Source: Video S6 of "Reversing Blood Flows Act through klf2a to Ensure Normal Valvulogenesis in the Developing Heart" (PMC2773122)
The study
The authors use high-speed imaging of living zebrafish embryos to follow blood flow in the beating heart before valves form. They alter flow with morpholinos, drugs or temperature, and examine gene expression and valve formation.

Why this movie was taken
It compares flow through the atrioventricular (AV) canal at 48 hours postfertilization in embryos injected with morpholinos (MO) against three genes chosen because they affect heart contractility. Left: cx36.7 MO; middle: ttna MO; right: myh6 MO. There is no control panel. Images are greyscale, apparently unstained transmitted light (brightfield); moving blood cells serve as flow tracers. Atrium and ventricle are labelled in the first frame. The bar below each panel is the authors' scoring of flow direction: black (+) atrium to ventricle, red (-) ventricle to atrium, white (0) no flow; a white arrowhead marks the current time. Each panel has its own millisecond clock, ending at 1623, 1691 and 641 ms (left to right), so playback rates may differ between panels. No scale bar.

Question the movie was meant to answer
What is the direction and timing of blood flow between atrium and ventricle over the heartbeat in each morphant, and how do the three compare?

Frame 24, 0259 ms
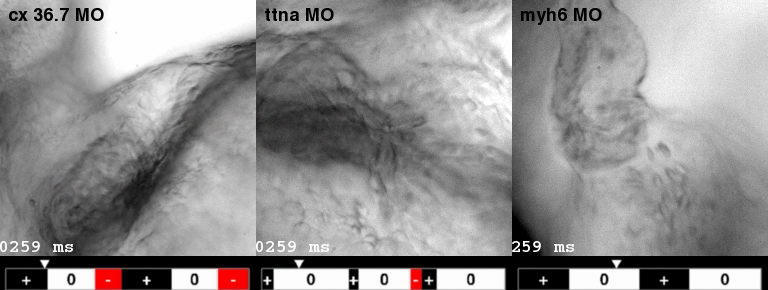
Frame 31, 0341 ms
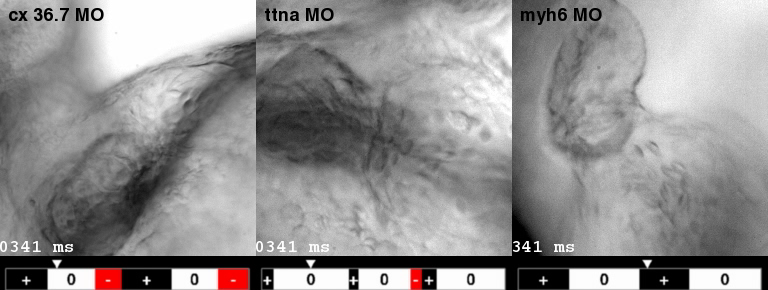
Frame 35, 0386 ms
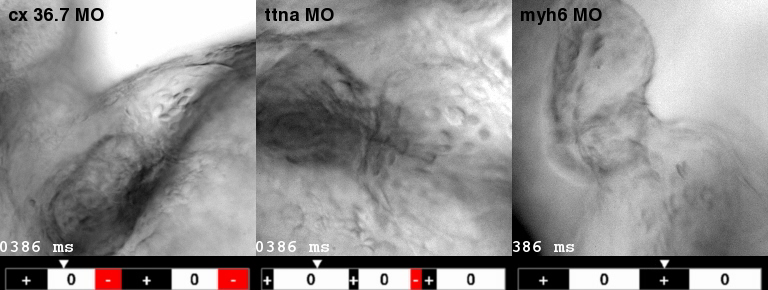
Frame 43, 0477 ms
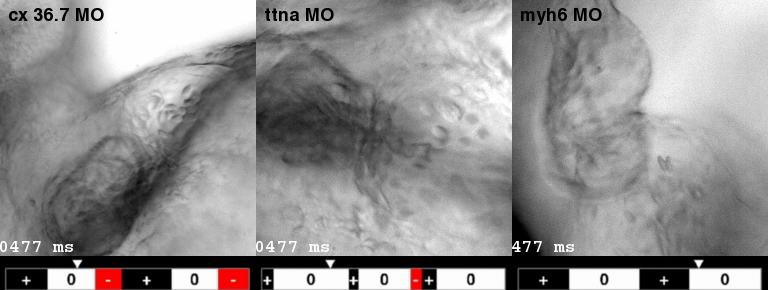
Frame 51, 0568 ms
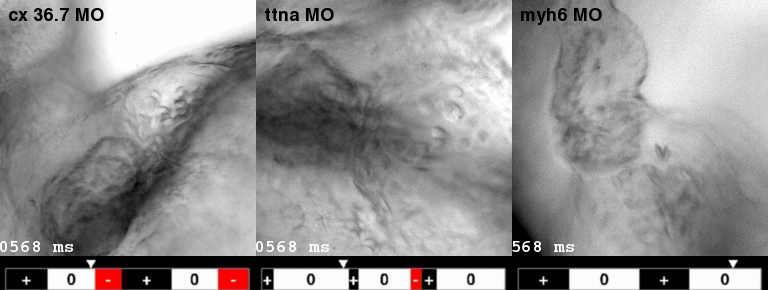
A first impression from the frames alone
The ventricle may refill from both ends, with backflow hidden at the outflow. Dark cells appear in the upper lumen from about 350 ms, just as the end facing the atrium re-expands. The atrial pair has only just reached the canal, so it cannot be these cells. Elongated cells also showed in this region during the first filling (about 68-136 ms). At this age no leaflets guard the outflow, so a relaxing ventricle could draw blood back from the outflow tract as well as forward from the atrium (inference). The score covers only the AV canal, so 'no reversal' there may not mean no reversal in the heart, and outflow endocardium might see oscillating flow that canal endocardium lacks. Residual cells coming into focus is the main alternative.

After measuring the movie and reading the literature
Filling ventricle pushes blood outward, not backward
In this one zebrafish heart with a weakened atrium, the dark blood cells that show up in the upper ventricle during refilling are mostly moving up from the lower ventricle toward the exit, so the movie gives no sign of blood being drawn back in from the outlet.

What cannot be tested comes first. The outflow tract lies at or above the frame edge, no other opened movie has a myh6 embryo, and pressure was not measured. The claim below covers one embryo, two beats and the visible ventricle.

At 48 hours the zebrafish heart has no valve leaflets, so a relaxing ventricle might fill from its outlet as well as from the atrium. The first reader saw dark cells appear in the upper ventricle as the lower end re-expanded, and suspected backflow. The cells are real, and they appear in both beats. Which way do they move?

The beats are 28 frames apart, and their walls repeat while blood cells do not. Subtracting matching phases leaves the cells. In the strip nearest the outflow, motion during filling is outward in 14 of 14 steps across both beats. Across the upper lumen it is outward in 10 of 11 steps in the second beat and 9 of 11 in the first, with one inward step. Linking individual spots gives 29 outward, 18 still and 2 inward of 49. The walls move the other way during frames 34-39. An inward train injected into the same images was detected in 90 of 90 steps, and in the cx36.7 panel the tracking reverses in both periods the authors scored as backward. The cells therefore most likely came from lower in the ventricle.

Several measurements are less tidy. One step, frame 33 to 34, prefers a small inward shift in places, and longer jumps in the first beat are ambiguous. Cells sit about 20 pixels apart, so I read that step as aliasing (inference). Lower in the ventricle, 7 of 46 filling links are inward. At the end of filling the cells slip back 1 to 3 pixels per frame, and 9 of 17 lower links are inward; the left wall slips almost as much, so a true recoil is possible but not shown.

Seen is the outward movement. Inferred is its cause, entering blood pushing resident blood along the tube. The first reader was right that the atrial pair could not be these cells, but they need not have come from the outlet.

The source paper scores flow at the AV canal and atrium, and no outflow measurement was found. Its Figure S5 plots about 17% reversing AV flow for myh6 morphants, unlike this movie. Bidirectional outflow-tract flow from 56 hours is already published (PMC6779468), so even a positive result would have been of a known kind.

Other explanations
1) Backflow drawn from the outflow (the finding). For: no leaflets at this age; reversing outflow flow is published from 56 hpf; two inward links and one aliased step. Against: 14 of 14 top-strip steps outward, and an inward train of this speed would have been detected (90 of 90 steps). Tracking in the cx36.7 panel also flips sign in both periods scored as reversed (frames 57-67 and 129-137). About 4% as the source of these cells. Reversal beyond the frame edge is untested.
2) Residual cells only coming into focus. Many links are still (18 of 49), and some darkening at frames 33-36 may be focus; but the coherent outward shift in the top strip needs movement. About 6% as the whole explanation.
3) Small end-filling recoil (steps 40-42 and 12-14), an addition rather than an alternative. Two beats of 2, 9 of 17 lower links inward, but close to wall motion. About 25% that a true recoil relative to the wall exists.
4) Drift, splice or compression. Rejected: fixed dust spot, matching beats, clean wall subtraction.

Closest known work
Nearest: PMC6779468 (opened by passage): zebrafish outflow-tract blood flow is bidirectional from 56 hpf until leaflets work at 144 hpf; same site and idea, but older, not myh6, labelled cells. PMC8284633 (opened): labelled-cell tracking from AV canal to outflow, with flow reversal across the valves at end systole and end diastole at 3 dpf. PMC11346936 (opened): medaka flow reversal at the outflow tract at 13 dpf but not at 3 or 8 dpf. PMC5679653 (opened): flow modelling with weak atrium mutants at 4 dpf, assuming a fully closed outflow during filling. PMC2773122 (source, opened): AV canal only. Left as new: nothing established; only a one-embryo note that the upper lumen moves outward while filling.

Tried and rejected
Raw and high-pass inspection (walls too strong); darkness alone as evidence of entry (cannot tell focus from motion); the single 33-34 step (aliased by cell spacing); automatic bottom-wall position after frame 40 (lost the edge); spot links during ejection (too many errors at high speed). Not run: tracking of outflow ends in other movies, and any test of what drives the flow.

